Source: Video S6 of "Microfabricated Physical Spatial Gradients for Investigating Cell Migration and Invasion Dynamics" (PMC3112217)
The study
The authors built PDMS microchannels on glass in which a wide channel joins a narrow one through a tapered junction, and filmed single cells of three types in them to see how cells respond to a physical spatial gradient.

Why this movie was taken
It is a single-channel example for MCF-10A, a non-transformed human mammary epithelial line used as the non-metastatic cell type. Cells were loaded from the wide-channel side. Transmitted-light timelapse, 10× objective, 37°C; no fluorescent marker or drug is mentioned. One panel: the wide channel (15 µm wide, 10 µm high) is at left, the taper in the middle, the narrow channel (4 µm wide, 10 µm high) at right. The taper angle of this channel is not stated (the device has 1 to 40 degrees). Images were recorded every 2.88 min; whether the file keeps every image is not stated. Playback is given as 10,000 times real time (1 s of video = 2.78 h). No clock or scale bar; use the 15 µm channel width as scale.

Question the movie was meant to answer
How do the cell's position, direction of movement and shape change over time in a channel that narrows?

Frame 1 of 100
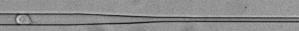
A single MCF-10A cell, a non-transformed mammary epithelial cell, sits in a channel that confines it on all sides and will squeeze it harder the further it advances. Such cells generally crawl by polymerising actin at a leading edge, gripping the substrate through integrin adhesions and retracting the rear with actomyosin contraction. In a channel, the walls restrict protrusion to two directions, so the cell can only go forward, stop or reverse. The cytoplasm deforms readily, but in other confined cells the stiffer nucleus usually limits passage, and a 4 µm gap is probably narrower than this nucleus at rest. With no chemoattractant mentioned, the experiment asks whether geometry alone changes the cell's persistence, direction and shape.

At present the cell is in the uniform wide segment, roughly 65–70 µm short of the taper, so it has not yet met the gradient. It spans most or all of the 15 µm width and is only about 23 µm long, compact rather than stretched. It already looks asymmetric: a rounded, refractile body lies away from the taper, while a thinner, slanted edge reaches along one wall toward it. That edge is probably a lamellipodium-like front, suggesting polarity toward the narrowing, but one frame cannot show movement. The taper and narrow channel contain no visible cell.

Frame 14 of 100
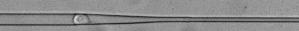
The cell is migrating actively and persistently toward the narrowing, confirming the polarity suggested earlier. It has advanced about 80 µm without reversing, and its front now lies just inside the taper's mouth. If every image was kept, this averages about 2 µm/min, brisk for an epithelial cell; dropped images would make it slower.

Its pace varies with the shape of its front. Progress slows roughly by half around frames 5–7, when the cell is shortest, about 20 µm, and its leading edge blunt. By frame 10 a slanted edge again reaches along one wall, the cell lengthens to about 24 µm, and it speeds up. Actin-driven protrusion probably weakened and then recovered while rear retraction kept pace. That coupling argues against passive drift, though flow cannot be excluded.

Nearly all this travel was in the uniform segment, so it reflects confinement rather than the gradient. The walls have barely narrowed here, and neither slowing nor added elongation shows a response yet.

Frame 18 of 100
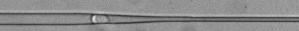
The cell carries its migration into the gradient without hesitating: by frame 18 its whole body, rear included, lies within the taper. Front and rear each advance about 6–7 µm per frame, close to or slightly above the earlier average, with no pause or reversal. Protrusion and rear retraction therefore remain coupled, and mild narrowing alone does not trigger a turn-back.

The channel at the cell's front is now about 11–12 µm wide, and the cell still fills it. Its length has changed little, from about 23 to 25 µm, which is near the measurement limit but is roughly what a deformable body of constant volume would need. The leading edge is slanted along one wall through frame 16, then blunter, yet speed holds. Front shape therefore predicts pace less well than I suggested earlier.

The nucleus cannot be clearly identified, but this gap is probably still wide enough to pass it with little squeezing. The demanding part lies ahead, with roughly 70–75 µm of gentle taper remaining.

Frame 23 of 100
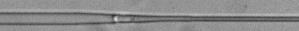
The cell is now visibly elongating as it advances: its length grows from about 25 to 30 µm while the channel around it narrows from roughly 13 to 10–11 µm. Most of the lengthening occurs by frame 21. The front gains about 35 µm over the interval and the rear about 31 µm, so retraction continues but lags slightly. The stretch is about what a constant-volume body would need in a channel of fixed height, so passive reshaping could explain it; stronger protrusion or a more firmly attached rear could also contribute.

Confinement has not yet stalled or reversed migration. Pace stays near 6–7 µm per frame until frame 22, and the smaller final step is too brief to call a slowdown. The leading edge alternates between slanted and blunter, again without matching changes in speed.

The rear remains a rounded, refractile cap behind a flatter-looking front. That could reflect cortical rounding, though the image is softer in these frames, which also exaggerates the cap. The nucleus cannot be located, so its deformation remains untested. Roughly 35 µm of taper lies ahead of the front.

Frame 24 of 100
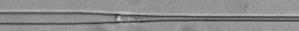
The cell keeps its coordinated advance but takes a second short step. Front and rear each move only about 4 µm in this frame, below the 6–7 µm usual until frame 22, so two consecutive intervals are now slow at both ends. Protrusion and rear retraction therefore remain coupled, and the cell's length holds near 30 µm rather than jumping. Resistance to squeezing the body, or weaker protrusion, could each slow both ends together; two intervals cannot yet establish a lasting slowdown.

The front now lies where the channel is about 8–9 µm wide and is slanted, reaching farthest along the same wall as in the original approach. That is consistent with a lamellipodium-like edge at work in the taper, but it gives no sign of a sudden burst of extension.

The rear cap looks less refractile and the front more textured. The image sharpens in this same frame, so neither change can be taken as the cell flattening or detaching, and the nucleus remains unresolved.

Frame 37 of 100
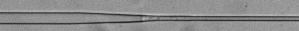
The cell keeps advancing into ever tighter confinement, but now much more slowly, and it draws out as it goes. Its rear moves about 36 µm in 13 frames, roughly 3 µm per frame against 6–7 before, and slows to about 2 µm per frame after frame 33. The small steps around frames 23–24 therefore began a lasting slowdown, though the cell neither stalls clearly nor reverses.

The front slows less, averaging about 4–5 µm per frame. The cell therefore lengthens steadily, from about 30 µm to 35 by frame 28, about 46 by frame 33 and roughly 50 by frame 37. Its faint, thin tip enters the narrow channel around frames 31–32, where it advances fastest, and it keeps moving forward to the end of the interval.

The channel's width falls in step, so much of this lengthening is what a constant-volume body would need; sustained protrusion is probably what carries the thin tip forward.

The rear now sits where the channel is about 8 µm wide. Resistance from the nucleus and compressed cell body probably limits speed: in MDA-MB-231 cells, passage becomes less frequent and slower once channels are narrower than the nucleus (PMC11338266). Weaker protrusion could also explain the slowing, and the nucleus remains unresolved here.

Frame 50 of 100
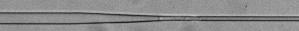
The cell draws almost its whole body into the narrow channel, first with its front pulling ahead, then with both ends nearly stalling together. Until about frame 45 its leading edge advances roughly 3 µm per frame while its rear averages about 2, so the cell lengthens from about 50 to nearly 60 µm. From frames 45–50 both ends slow to about 1.5 µm per frame and the length levels off, without any reversal.

The rear now sits at or near the end of the taper, so almost the whole cell, probably including its unseen nucleus, occupies the narrow segment. No abrupt stall marks nuclear entry; the 10 µm height may let the nucleus deform without being squeezed in every direction.

Much of this lengthening could be constant-volume reshaping as the body is forced into a smaller cross-section. Early front advance suggests sustained protrusion against a resisting or weakly retracting rear. The later slowing at both ends fits higher drag on the whole confined body, or weaker protrusion as well, and the movie cannot separate these.

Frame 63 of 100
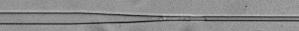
The cell has stopped advancing and started backing out, the first reversal in this movie. Until about frame 54 both ends still move forward, the front by about 13 µm and the rear by about 9 µm, bringing essentially the whole cell into the narrow segment at its greatest length, about 67 µm. It then stalls until about frame 58. From frame 59 both ends shift back toward the wide side, the old front by roughly 9 µm and the old rear by less, about 4–5 µm, by frame 63.

The old front therefore leads the retreat, and the cell shortens slightly, to about 62 µm. Since the rear moves too, this is not simply a front collapsing against a fixed rear. The cell is probably repolarising, with contraction at the old front and protrusion and traction beginning to switch to the old rear. Faint material appears at times beyond the refractile cap, as at frame 63, and could be a tentative new leading edge, while the darker, sharper old front may be becoming a trailing end. Recoil of the compressed body or weak backflow could also contribute. Since the reversal follows apparent whole-body entry, nuclear blockage alone explains it poorly.

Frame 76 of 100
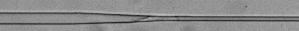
The cell turns its reversal into sustained migration back toward the wide channel, and its former rear now behaves as a front. The old front retreats about 40 µm through the narrow segment. The opposite end gains only about 15 µm by frame 72, then roughly 20–25 µm more by frame 76, when the old front also retracts fastest.

This favours repolarisation over simple recoil, which would be expected to start fast and fade. Both ends move back at a similar 2 µm per frame until frame 72, so the cell stays about 60–65 µm long: contraction of the new rear and advance of the new front are roughly matched. Through this slow phase the refractile cap is often oblique, reaching farther along one wall. At frame 74 a small refractile knob, perhaps a ruffle or bleb, pushes into the taper, and by frame 76 a thin, slanted edge reaches along that wall, resembling the lamellipodium-like front of the original approach.

Widening space may ease the cell's exit and favour protrusion there, although backflow remains possible. The nucleus is still unresolved.

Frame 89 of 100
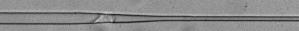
The cell completes its escape from the narrow segment and crawls back up the taper, regaining most of its compact shape. The new rear moves about 90 µm while the new front gains about 55–60 µm, so the cell shortens from about 65 to 30–33 µm. That is only slightly longer than the 27–28 µm it had at similar widths on the way in, so the stretch was largely reversible and probably left no lasting deformation.

Exit is fastest at first: the trailing end retracts about 9 µm per frame until about frame 81, having cleared the narrow segment near frame 80, then both ends settle near 4–6. The early burst probably combines contraction with release of the squeezed body, so recoil may contribute more than I allowed.

From about frame 81 to 88 the cell's front half is irregular and coarsely textured, with an uneven edge that changes from frame to frame. This probably reflects ruffling or blebbing as the new front spreads into the wider space. By frame 89 it is again a smoother, slanted front reaching along one wall, with a blunt rear following. The steady advance and active-looking front still favour repolarised migration, though backflow remains possible.

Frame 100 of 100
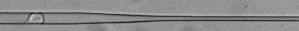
The cell leaves the taper around frame 95 and keeps crawling back through the uniform wide channel, ending close to where the movie found it. It speeds up as confinement eases, from about 7 µm per frame to roughly 10, faster than on its way in.

Through frame 93 a thin, slanted front reaches along one wall, drawn out at frames 92–93 into a sheet extending 10 µm or more ahead of the body, probably a lamellipodium. The sheet then shortens to a small foot and the cell becomes blunter and more domed, going from about 35 µm long with its sheet to 24 µm, essentially its starting length. Speed stays high despite the blunter front, so visible front shape again predicts pace poorly; lower resistance or weaker adhesion could contribute. Steady backflow should slow as the channel widens, so the acceleration favours active migration, although a loosely attached cell could still drift. A rounded internal outline may be the nucleus, but is uncertain.

Overall, this cell entered the narrow segment, stretched about threefold, reversed and recovered its shape. Confinement may have triggered the repolarisation, but one cell cannot exclude a spontaneous turn.

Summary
An MCF-10A cell crawls through a channel that leaves it only two directions, presumably by coupling actin protrusion at one end to contraction at the other. Times assume every image was kept. It migrated up the wide channel at 6–7 µm per frame (about 2 µm/min) and was fully inside the taper by frame 18 (49 min), lengthening as the walls closed in. From about frames 23–24 (63–66 min) it slowed, its rear to 2–3 µm per frame and its front less, so the cell stretched further, reaching the narrow channel with its tip around frames 31–32 (1.5 h). It lay essentially entirely in the narrow segment by frame 54 (2.5 h), about 67 µm long, then stalled. From frame 59 (2.8 h) both ends moved backward, the old front leading, and by frame 76 (3.6 h) the old rear had become a slanted front, which suggests repolarisation. The cell cleared the narrow segment near frame 80 (3.8 h), left the taper near frame 95 (4.5 h), and was about 24 µm long by frame 100 (4.75 h), near its starting position. Nucleus, adhesions and actin were not resolved.

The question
The movie answers this clearly for one cell's position, direction and overall shape, but only partly for what the gradient causes. The cell advanced until about frame 54, stalled, and moved back from frame 59 to frame 100. It was compact in the wide channel (22 µm, frame 1), longer in the taper (30 µm, frame 23), longest in the narrow segment (about 58–68 µm, frames 50–63), and compact again by frame 100. Length rose roughly as a constant-volume body would need, so elongation by itself does not show an active response. Inward speed fell as width fell (frames 23–50); outward speed rose once the cell was in the wide channel (frames 95–100). The low-contrast tip makes length less certain around frames 29–50. Without a straight-channel control or more cells, the reversal cannot be assigned to the gradient: another MCF-10A cell in the same study (Video S5) paused for tens of frames at its taper and then went through.

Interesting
First, the cell reversed after apparently complete entry, with both ends moving and little loss of length. Sustained confinement may trigger repolarisation, rather than the taper simply blocking the nucleus. A pause before turning also occurs in cells on short adhesive lanes, which depolarise at the end and repolarise after a delay (PMC7153896). I am confident of the reversal, not its cause. Imaging labelled nuclei, F-actin and myosin in tapered and straight 4 µm channels would test this.

Second, outward migration was faster than inward: about 10 against 6–7 µm per frame in the wide channel. Confinement may leave contractility raised or adhesion weakened, although backflow could contribute. I am moderately sure of the difference, given that it comes from one cell. Tracer beads, traction or adhesion reporters, and ROCK or myosin inhibition would separate these.

Third, the slanted front seems to reach along the same side wall inward (frame 1) and outward (frames 76 and 89–93). That wall may offer better adhesion, or the cell may keep a lateral asymmetry through reversal. My confidence is low, because the slant is intermittent. Scoring many cells with imaged wall coating and paxillin would distinguish these.

